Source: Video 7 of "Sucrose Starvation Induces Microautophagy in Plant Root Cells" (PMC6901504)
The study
The authors deprive Arabidopsis seedlings of sucrose and follow the vacuolar membrane (tonoplast) and autophagy markers in living root cells, often with E-64d, a papain-family protease inhibitor known to make FM4-64-stained vesicles accumulate.

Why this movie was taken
It follows the autophagy marker ATG8a together with the tonoplast dye. Root cells of 35Spro:GFP-ATG8a plants, seen by confocal microscopy. Green is GFP-ATG8a, which labels cytosol and autophagosomes. Magenta is FM4-64, loaded and then washed out before starvation so that it stained only the tonoplast at that point. Cells were then starved of sucrose with E-64d; the treatment time for this movie is not stated. Single merged panel, printed clock from 0 to 64 sec, 65 frames (about 1 s apart), played at 10X speed. No scale bar is visible.

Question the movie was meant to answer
How do the GFP-ATG8a and FM4-64 signals of individual structures behave over about a minute in a starved, E-64d-treated root cell?

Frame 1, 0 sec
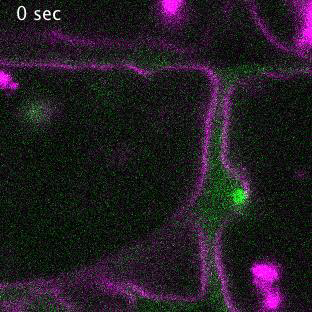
These are root cells, each mostly filled by a large vacuole that leaves only a thin layer of cytoplasm. The tonoplast, carrying FM4-64 loaded before starvation, bounds each vacuole. The paired membranes running side by side enclose an unbroken strip of ATG8a-containing cytoplasm, with no dark, unlabelled wall line like the gap at the upper cell boundary. They may be the two faces of a cytoplasmic strand across one cell, whose vacuole areas I call left and right vacuoles; a thin wall between two cells is not excluded.

When sugar runs out, plant cells recycle their own contents. ATG8 is attached to lipid on growing autophagosomes, whose outer membrane then fuses with the tonoplast and releases an autophagic body for digestion. In microautophagy, the tonoplast itself engulfs cargo, so tonoplast dye would enter the lumen. E-64d slows breakdown by cysteine proteases, so delivered material persists. The movie tests whether ATG8a and tonoplast membrane travel together or separately.

At 0 sec, GFP-ATG8a is dilute in the cytosol, which widens into a pocket between the vacuoles. There a compact ATG8a punctum sits against a tonoplast that bulges around it toward the right-hand vacuole. It could be an autophagosome docked there or cargo being engulfed, though an overexpression aggregate is possible; one frame cannot decide. Strongly FM4-64-positive, ATG8a-poor bodies appear within the vacuole areas, probably undegraded membrane accumulated earlier. A blurred body in the left vacuole carries weak signal from both markers, perhaps material already delivered.

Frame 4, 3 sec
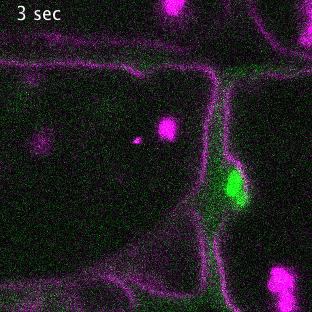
The ATG8a structure in the cytoplasmic pocket is moving against the tonoplast rather than entering the vacuole. Over 3 s the punctum becomes larger, then elongated, and by 3 sec a second, dimmer lobe lies beside it along the same membrane. In other work autophagosomes take minutes to form, so this is probably not new growth. More likely the structure is rolling or rising into the focal plane, or a second ATG8a body is arriving next to it. FM4-64 still curves around its vacuolar side, with no sealed ring and no strong dye on the structure itself, so neither engulfment nor fusion is shown.

In the left vacuole, FM4-64 bodies without evident ATG8a come into focus within a second or two, while the paired bodies in the right vacuole drift. Such motion fits loose bodies jostling in fluid lumen, not sudden formation. The weak dual-marker body is lost by 1 sec; the faint FM4-64 body later seen nearby cannot be confirmed as the same one.

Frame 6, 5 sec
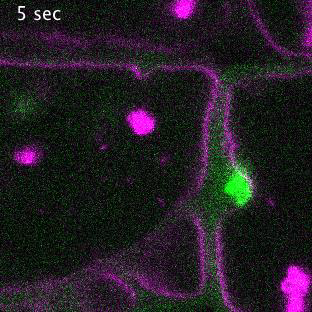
The ATG8a structure stays pressed against the tonoplast, and its two lobes now read as one body. The dimmer lobe brightens to match the first by 4 sec, and by 5 sec the body is shorter and broader. This is probably one irregular body, or a tight cluster, turning through the focal plane; merging of two autophagosomes is possible but not shown. Where it touches the tonoplast, the ATG8a and FM4-64 signals overlap along the vacuolar edge. That fits close contact, but optical blur alone could mix them, so it is not evidence of fusion.

Just beside the body, the same tonoplast shows a small FM4-64 loop on its cytoplasmic side at 4 sec and a thickened patch at 5 sec, perhaps a flexing fold.

In the left vacuole, the large FM4-64 body travels away from the wall without gaining visible ATG8a, while another sharpens into focus. A faint, diffuse ATG8a patch with little FM4-64 also appears there, possibly the earlier weak body returning.

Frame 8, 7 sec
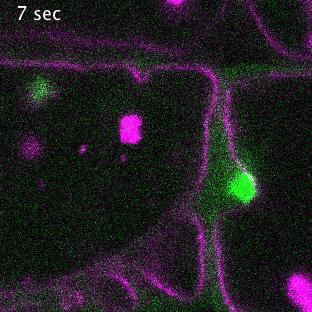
The left vacuole now shows an ATG8a body behaving like loose cargo in its lumen. The diffuse ATG8a patch sharpens at 6 sec, then blurs again as it shifts, so it is moving through focus rather than switching on. It is probably an autophagic body, though cytoplasm bulging in from above or below the section could look similar. If it is inside, slowed proteolysis or an enclosing membrane may be preserving its GFP. Weak FM4-64 fringes it at 7 sec, too faint and blurred to prove a dyed membrane. The large FM4-64 body travels separately without visible ATG8a and turns to show two lobes, suggesting clustered membrane.

The ATG8a structure in the pocket between the vacuoles rounds up and presses slightly farther toward the right vacuole. The tonoplast beside it smooths, and FM4-64 follows its vacuolar face, but its other side stays open to cytoplasm: contact, still not engulfment.

Along the left vacuole's upper edge, a small tonoplast fold into the lumen persists and deepens slightly without detaching.

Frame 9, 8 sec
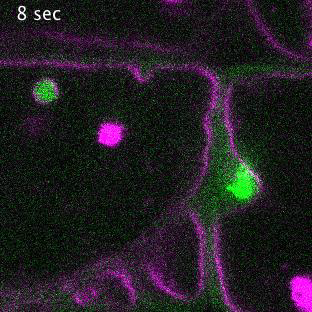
The left vacuole now holds an ATG8a-filled body wrapped in tonoplast dye. As it drifts toward the cell interior and comes into focus, the hazy patch resolves into a round body with ATG8a inside and a thin, uneven FM4-64 rim on most sides. This revises my 7 sec reading: an ordinary autophagic body keeps only the autophagosome's inner membrane, so a rim of preloaded tonoplast dye better fits tonoplast that has wrapped cytoplasm, as in microautophagy. A still-attached invagination cut in cross-section, or dye that reached autophagosome membrane during starvation, remains possible. Its interior outshines most nearby cytosol, so ATG8a may be concentrated there, with the membrane perhaps shielding GFP from acid.

The large FM4-64 body moves on and turns to show one lobe, still without visible ATG8a, while its smaller neighbours leave focus.

At the pocket between the vacuoles, the tonoplast peaks more sharply around the docked ATG8a structure, which stays open to cytoplasm. The upper fold persists, unsealed.

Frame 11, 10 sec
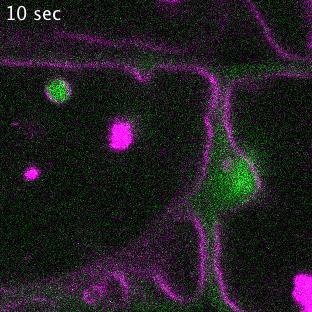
The ATG8a body in the left vacuole now behaves like a free, membrane-bound parcel. It drifts along the lumen at nearly constant size while the tonoplast beside it stays put, and by 10 sec FM4-64 traces most of its outline around an ATG8a-filled interior. Rim and contents travel together, which strengthens the case for tonoplast-wrapped cytoplasm and weakens the attached-invagination reading, though a sliding neck outside the section is not excluded. The large FM4-64 body and a smaller one that enters at 9 sec head broadly the same way at different speeds, still without visible ATG8a. Lumenal flow plus independent tumbling probably moves them.

At the pocket between the vacuoles, the compact ATG8a structure dims at 9 sec and is a diffuse haze by 10 sec, most likely leaving focus, because digestion or bleaching would hardly spare the nearby ATG8a signals. The tonoplast bulge outlasts it and rounds out, so my earlier link between bulge and punctum was too tight; the pocket's cytoplasm may hold it open. A faint FM4-64 patch appears inside the pocket, perhaps a membrane fold or vesicle.

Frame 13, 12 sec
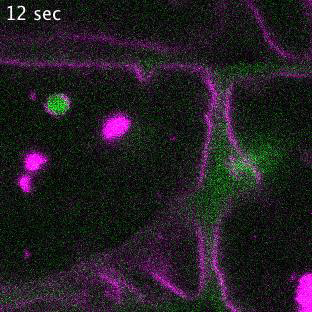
The cytoplasmic pocket between the vacuoles is being reshaped, and its ATG8a signal now extends past the in-focus tonoplast. At 10 sec the ATG8a haze lay mostly behind the bulging tonoplast. At 11 sec it spreads across a more pointed bulge, and by 12 sec a diffuse patch lies on the right-vacuole side of a narrower, crumpled bulge with extra FM4-64 folds. Probably a cytoplasmic lobe overhangs the vacuole above or below the section. That could be an early step of engulfment, but a tilted, moving tonoplast explains it equally well. The patch has no sharp edge or FM4-64 rim of its own, so release is not shown.

In the left vacuole, the ATG8a parcel barely moves until 11 sec, then shifts deeper into the lumen with its FM4-64 rim, further supporting a free body. The large FM4-64 body tumbles, and two others sharpen into focus, still without visible ATG8a. The upper fold remains attached.

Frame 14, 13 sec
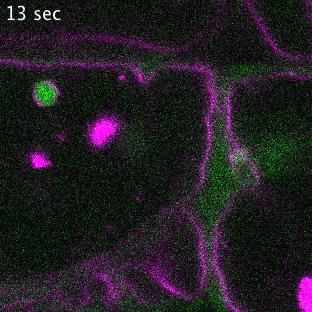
The ATG8a signal beside the cytoplasmic pocket is separating from the tonoplast, which favours a body in the right vacuole over the overhanging lobe I proposed at 12 sec. The diffuse patch that abutted the bulge now lies farther into the lumen, with a darker gap between them, while the bulge holds its place as a crumpled FM4-64 loop enclosing weak ATG8a. The patch is probably an out-of-focus parcel drifting away, as the left vacuole's was before it sharpened. A connection outside the section remains possible, and no pinching-off was seen.

In the left vacuole, the rimmed ATG8a parcel reverses toward the upper tonoplast, moving over half its diameter in a second without touching it. The large FM4-64 body heads another way, so uniform flow alone cannot explain both. The parcel's rim is brightest on opposite sides; polarized excitation of FM4-64 can do this, so its gaps need not mean missing membrane.

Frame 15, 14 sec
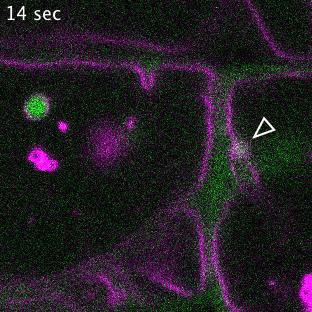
The tonoplast at the cytoplasmic pocket now has dye-stained membrane on both sides of the bulge. A line on its cytoplasmic side, only hinted at by 13 sec, runs roughly parallel to the outer membrane, with weak ATG8a between. At its upper end ATG8a and FM4-64 overlap in a small patch, which the authors' arrowhead marks. The tonoplast may be folding around cytoplasm there, but the lower end looks unsealed and a tilted fold would look similar. The ATG8a haze in the right vacuole stays broad, so its identity is unresolved.

In the left vacuole, the ATG8a parcel turns away from the upper tonoplast, its FM4-64 rim now nearly continuous, as wrapping membrane predicts. The large FM4-64 body blurs as it leaves focus, while another sharpens into joined lobes, one with a dimmer centre, suggesting clustered vesicles. The upper fold now shows both limbs of a cytoplasm-filled invagination, still open to the cytoplasm.

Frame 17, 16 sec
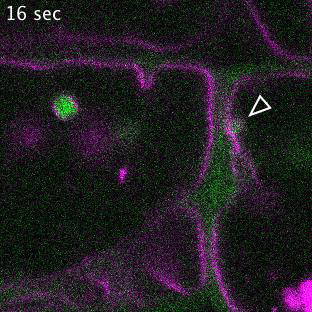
The small structure carrying both ATG8a and FM4-64 at the pocket is moving along the tonoplast, so it behaves more like a discrete body than the fixed fold overlap I favoured at 14 sec. It climbs steadily away from the pocket. By 16 sec it lies on the vacuolar side of a continuous FM4-64 line that separates it from the cytoplasm. It could be a wrapped parcel nearly or already inside the right vacuole, but it has no clear rim, and a sliding, tilted fold could look similar. The double-membrane bulge below narrows, and the broad ATG8a haze in the lumen weakens and shifts away, probably losing focus.

In the left vacuole, the rimmed ATG8a parcel travels more than its own diameter parallel to the tonoplast without touching it, as a free body would. The lobed FM4-64 body blurs within a second. A faint ATG8a haze farther along the lumen may be a second, out-of-focus parcel. The upper fold stays attached and open.

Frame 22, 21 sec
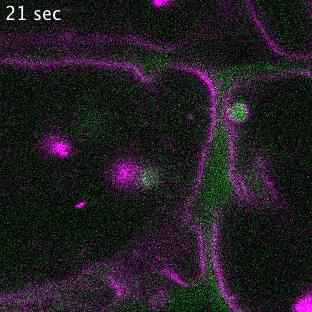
The small ATG8a structure beside the right vacuole's tonoplast now looks like a wrapped parcel, not the sliding fold I kept open at 16 sec. At 17 sec it resolves into an ATG8a core with a rim carrying FM4-64, and the rim persists as the body slips back toward the pocket at 18 sec, then travels about its own diameter the other way by 20 sec. It stays on the vacuolar side, as a body in the lumen held at or rolling along the membrane would. A thin neck is not excluded, since the rim blends with the tonoplast where they touch. The double-membrane bulge below first reaches toward it, then separates and splays open, so it is a distinct structure; its role in making the parcel is unproven.

In the left vacuole, the larger ATG8a parcel blurs within a second, probably leaving focus. A second body carrying both markers sharpens beside a large FM4-64 body; their similar drift since 19 sec suggests shared flow or adhesion.

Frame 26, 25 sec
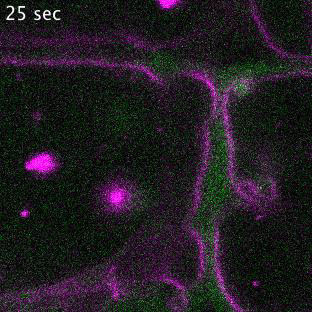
In the left vacuole, the ATG8a body and its FM4-64-rich neighbour now behave like two bodies stuck together and tumbling. As ATG8a sharpens at 22-23 sec, the neighbour blurs. By 25 sec the neighbour is compact and ATG8a nearly lost, yet they stay side by side as they drift. This favours adhesion over shared flow alone. Each keeps its own marker content, so no mixing is shown; the ATG8a loss is most likely defocus, not digestion. The other large FM4-64 body turns without gaining visible ATG8a.

The small wrapped parcel in the right vacuole slides along the tonoplast toward the corner. At 23 sec its rim looks largely separate from the tonoplast, which weakens the thin-neck reading. By 25 sec it blurs across the tonoplast there, probably passing above or below a sloping membrane.

At the pocket, the splayed tonoplast folds back into adjoining loops around weak ATG8a by 24-25 sec. They remain joined to the tonoplast: compatible with early engulfment, without visible release. The left vacuole's upper fold has become shallower and one of its limbs fades from view, so it is retracting or tilting out of the section rather than sealing.

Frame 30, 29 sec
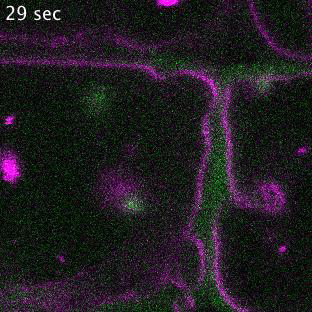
The tonoplast at the pocket is gathering its adjoining loops into a stalked fold that reaches into the right vacuole. By 28-29 sec they have become one rounded FM4-64 loop on a narrower neck, and the lower tonoplast limb curves toward the neck's base. This fits an invagination whose mouth is narrowing, a plausible step toward microautophagy, but the neck stays attached and little ATG8a is visible in the head. It also resembles a vacuolar bulb, a mobile multilayered tonoplast structure that stays continuous with the tonoplast and need not deliver anything (PMC4411111). A twisting membrane sheet could look similar.

In the left vacuole, ATG8a reappears at 28-29 sec on the same side of its FM4-64 neighbour as the neighbour blurs. That return supports defocus rather than digestion, and two adhering bodies rocking together. A separate ATG8a haze strengthens below the upper tonoplast without a visible rim. A faint haze has drifted in this part of the lumen since the larger parcel blurred at 17 sec, so it is probably that parcel hovering out of focus.

The small wrapped parcel has rounded the corner and, though blurred, creeps along the lumenal side of the right vacuole's upper tonoplast.

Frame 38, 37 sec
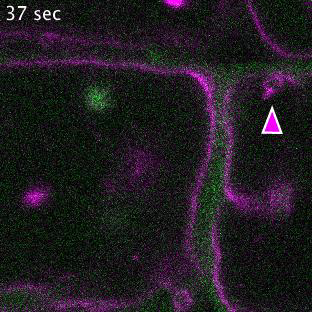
The wrapped parcel beneath the right vacuole's upper tonoplast abruptly loses its ATG8a signal while a membrane remains. From 30 to 36 sec it stays nearly in place with an ATG8a core inside an FM4-64 rim. By 37 sec, within about a second, the core has fallen to background and the rim is a crumpled, irregular FM4-64 outline, no dimmer than before. Defocus fits poorly because that membrane remains sharp, and bleaching fits poorly because ATG8a in the left vacuole's parcel brightens meanwhile. The membrane may have ruptured and let GFP-ATG8a disperse, or acid may have leaked in without full rupture and quenched the GFP; common GFPs dim strongly at vacuolar pH (PMC6032295). No ATG8a cloud spreads into the lumen, but dilution could hide one. Proteolysis alone seems too sudden, especially with E-64d. Replacement by another FM4-64 vesicle between frames is unlikely at the same spot, though not excluded.

The stalked fold remains attached, its head blurring, so no scission followed. The left vacuole's upper fold is gone by 31 sec, leaving smooth tonoplast: retraction or a shift out of the section, without visible release.

In the left vacuole, the paired ATG8a and FM4-64 bodies drift apart, weakening my earlier adhesion reading.

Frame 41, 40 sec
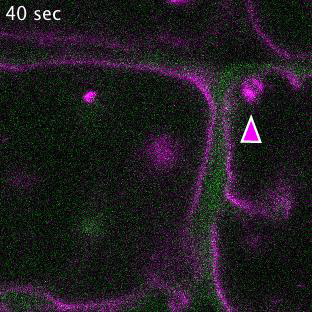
The emptied parcel in the right vacuole keeps its membrane, and its FM4-64 signal climbs while ATG8a stays at background. It is a dark-centred ring with a beaded tail at 38 sec, then draws into a compact, thick-sided body by 40 sec while moving back toward the corner. The membrane therefore stayed largely together, perhaps resealing after a leak or never tearing widely. By 40 sec FM4-64 is at least twice its 36 sec level, and brighter than when this parcel held ATG8a in sharp focus. Better focus explains part of the rise; membrane folding onto itself or another FM4-64 body sticking to it probably adds to it. Such remnants could be how ATG8a-free FM4-64 bodies accumulate here. Close by, the same tonoplast bends into a hook-like fold that lengthens into the lumen but stays attached.

In the left vacuole, the ATG8a parcel that is bright at 38 sec dims at 39-40 sec to a haze still above background, while a small FM4-64 body lies beside it. A similar small body was already loose nearby at 38 sec, so defocus and a passing neighbour fit better than a second emptying. Another ATG8a patch deeper in the lumen brightens meanwhile, so general bleaching is unlikely.

The stalked fold stays attached.

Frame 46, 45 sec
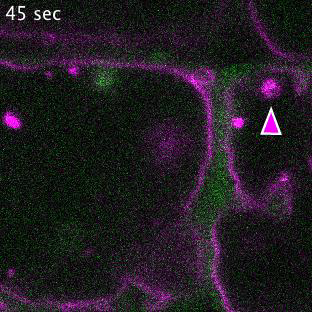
The emptied parcel in the right vacuole now looks like a persisting membrane vesicle that has lost its cytoplasmic signal. Its FM4-64 membrane tumbles as a dark-centred ring with a dense cap or attached vesicle, clearest at 44 sec, then appears compact at 45 sec. ATG8a does not return in any of these orientations, which further weakens defocus as the cause of its loss. Leakage with resealing, or acid quenching inside a closed membrane, remains possible.

The left vacuole's ATG8a parcel behaves differently: its haze strengthens at 42 sec, nearly fades at 43-44 sec, then is brighter beside the upper tonoplast at 45 sec, while FM4-64 bodies move separately. A signal that returns this way is drifting through focus, so this parcel has kept its contents.

A small FM4-64 body without evident ATG8a appears along the right tonoplast at 43 sec and slides upward, probably entering focus. The stalked fold's head sharpens around weak ATG8a, still attached, supporting a cytoplasm-filled invagination without scission.

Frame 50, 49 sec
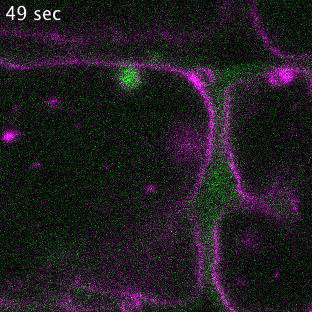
The two vacuoles now hold parcels in opposite states: one still carries its ATG8a cargo, while the other is only membrane. In the left vacuole, the ATG8a body slides along the upper tonoplast toward the corner, sharpening and brightening by 49 sec, with pale, partial FM4-64 at its edge. It is probably coming into focus rather than gaining protein, and its membrane may still shield GFP from acid.

In the right vacuole, the emptied vesicle drifts up against the tonoplast, opens into a clear dark-centred ring at 47 sec, then looks elongated with a dense cap at 49 sec. Even with its centre in view, no ATG8a is evident, so the loss was real and specific to this parcel. Its contact with the tonoplast is not evidence of fusion.

The small FM4-64 body beside the right tonoplast reverses downward at 46 sec and is lost by 47 sec, as a loose body leaving focus would be. The stalked fold blurs but stays attached. At the left vacuole's corner, the tonoplast has doubled into a small, brightly stained loop. It may be a folded sheet or a bulb, since bulbs stack membrane and stay joined to the tonoplast in other work (PMC4411111); it does not detach.

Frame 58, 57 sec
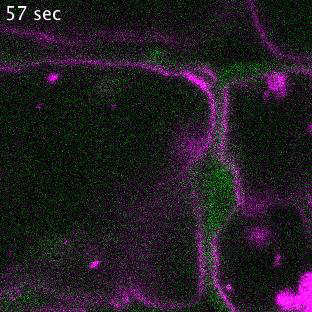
The ATG8a parcel in the left vacuole keeps its cargo until it leaves focus. At 50 sec, and again at 53-54 sec, an FM4-64 rim surrounds its ATG8a core, supporting tonoplast-wrapped cytoplasm. It dims at 51-52 sec and recovers, so that dip was not loss of contents. By 56-57 sec it is only a broad, fading haze with no sharp membrane left behind. That differs from the abrupt emptying at 37 sec, so defocus fits better than rupture, though the latter is not excluded.

The emptied vesicle in the right vacuole stays near the upper tonoplast, showing its dark centre again at 50-54 sec before turning irregular, still without ATG8a. In the left vacuole, an FM4-64 body touches the tonoplast at 51-52 sec and is separate by 53 sec: contact without fusion.

A large, lobed FM4-64 cluster without evident ATG8a drifts into the right vacuole's lower part, probably aggregated undigested membrane. The stalked fold's head fades, leaving a blurred stub; defocus is likelier than scission. A round FM4-64 body without evident ATG8a hovers just below the stalk, sharpest at 55 sec. It is seen while the fold's faint head is still in place, so it is a separate loose body rather than the head released.

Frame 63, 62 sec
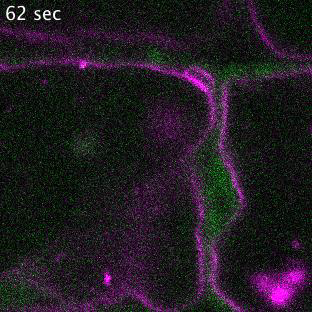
The right vacuole's tonoplast loses its stalked fold and returns to a simple bulge around the cytoplasmic pocket. The last signal of the head is gone by 58 sec, the stub is then only a small tail, and from 60 sec one smooth FM4-64 line encloses the pocket's diffuse ATG8a. Relaxation of the fold or its shift out of the section is likelier than completed microautophagy. The round FM4-64 body below the stub is still compact at 58 sec and leaves focus by 59 sec; it was there beside the intact fold, and it lacks evident ATG8a, so it is not a sign of scission. Within the pocket, a roundish ATG8a-poor area is now discernible, perhaps an organelle such as a plastid that excludes GFP and helps hold the bulge open.

In the left vacuole, a faint body carrying both markers emerges deeper in the lumen at 61-62 sec. If it is the parcel that faded at 57 sec, defocus rather than rupture explains that loss. The emptied vesicle in the right vacuole fades by 60 sec, probably leaving focus. Below, the large FM4-64 cluster rotates to show several joined lobes, still without evident ATG8a, consistent with undigested membrane clumping together.

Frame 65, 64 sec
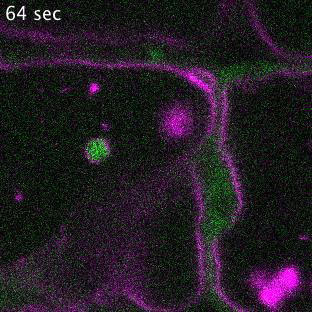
The left vacuole still holds an intact, cargo-filled parcel as the recording ends. The faint dual-marker body sharpens over two seconds into a round ATG8a core with a thin, patchy FM4-64 rim, lying well away from any tonoplast in this section. Core and rim sharpen together, so it is probably moving into focus, its wrapping membrane still protecting GFP from acid. If it is the parcel that faded by 57 sec, that loss was defocus; its identity cannot be traced. A tiny FM4-64 body touches it at 63 sec and is separate by 64 sec, with no visible exchange.

A larger FM4-64 body sharpens nearby without evident ATG8a, and the right vacuole's cluster turns to show two bright lobes. An FM4-64 spot on the left vacuole's upper tonoplast is gone by 64 sec, when a similar body lies in the lumen; another lumenal body was already nearby, so detachment is unproven. The pocket's tonoplast remains a smooth bulge, with no new fold or engulfment.

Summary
Sucrose-starved root cells can recycle cytoplasm by delivering it to the vacuole, through autophagosome fusion or by tonoplast engulfment. Here the vacuoles contain moving bodies of two main kinds: ATG8a-filled parcels with FM4-64 rims, and FM4-64 bodies without evident ATG8a. By 10 sec a parcel drifts in the left vacuole, its rim and core travelling together, as expected if preloaded tonoplast had wrapped cytoplasm. From 14 to 21 sec a smaller dual-marker structure moves from the cytoplasmic pocket along the right vacuole's tonoplast and resolves into a rimmed parcel; its release was not seen. Between 36 and 37 sec it abruptly loses ATG8a, while its membrane persists as a tumbling vesicle until about 59 sec, with brighter FM4-64 than before. A stalked tonoplast fold forms by 28-29 sec and is gone by 60 sec, and a smaller fold on the left vacuole flattens by 31 sec, neither with visible scission. At 64 sec a rimmed, ATG8a-filled parcel is present in the left vacuole. Full formation and digestion were not followed.

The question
The movie answers partly. In the right vacuole's parcel, ATG8a core and FM4-64 rim travel together (17-36 sec, blurred at 26-29 sec), then separate in fate: ATG8a falls to background within about a second at 37 sec, while FM4-64 remains and brightens (filled arrowhead, 37-46 sec). Rupture or acid quenching fits better than defocus, because the membrane is in focus repeatedly without ATG8a. Other parcels retain both signals when in focus (8-16, 22-23, 50-54, 64 sec); their ATG8a dims only when they blur, and can return. Most FM4-64-rich bodies never show ATG8a. This supports tonoplast-wrapped cytoplasm losing its content signal before its membrane, but shows one loss, not its cause. One optical section cannot establish every body's identity or how parcels formed.

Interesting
1. Parcel membranes may fail suddenly. One parcel loses its ATG8a while another in the left vacuole persists, suggesting local rupture or leak rather than gradual proteolysis. Moderately sure of the loss, unsure of its cause. Test: add an acid-stable cytosolic fluorophore and raise vacuolar pH with concanamycin A; dispersal means rupture, while retained signal favours quenching.

2. The tonoplast may form folds that retract. The right vacuole's fold grows a stalk, then disappears without visible release, and the left vacuole's upper fold flattens, so engulfment may often abort. Alternatively the stalked fold is a vacuolar bulb, a transient structure continuous with the tonoplast (PMC4411111), unrelated to delivery. Low confidence, because tilting or defocus could also explain it. Test: fast volumetric imaging, scoring scission in wild type and atg mutants.

3. Emptied membranes may feed the ATG8a-free FM4-64 clusters. The remnant resembles these bodies and gains FM4-64 signal after losing ATG8a, through better focus, folding or an attached body, but it was not seen to join the right vacuole's cluster. Speculative. Test: photoconvert a tonoplast protein in single parcels and follow them for longer, with and without E-64d, asking whether emptied membranes accumulate and cluster.

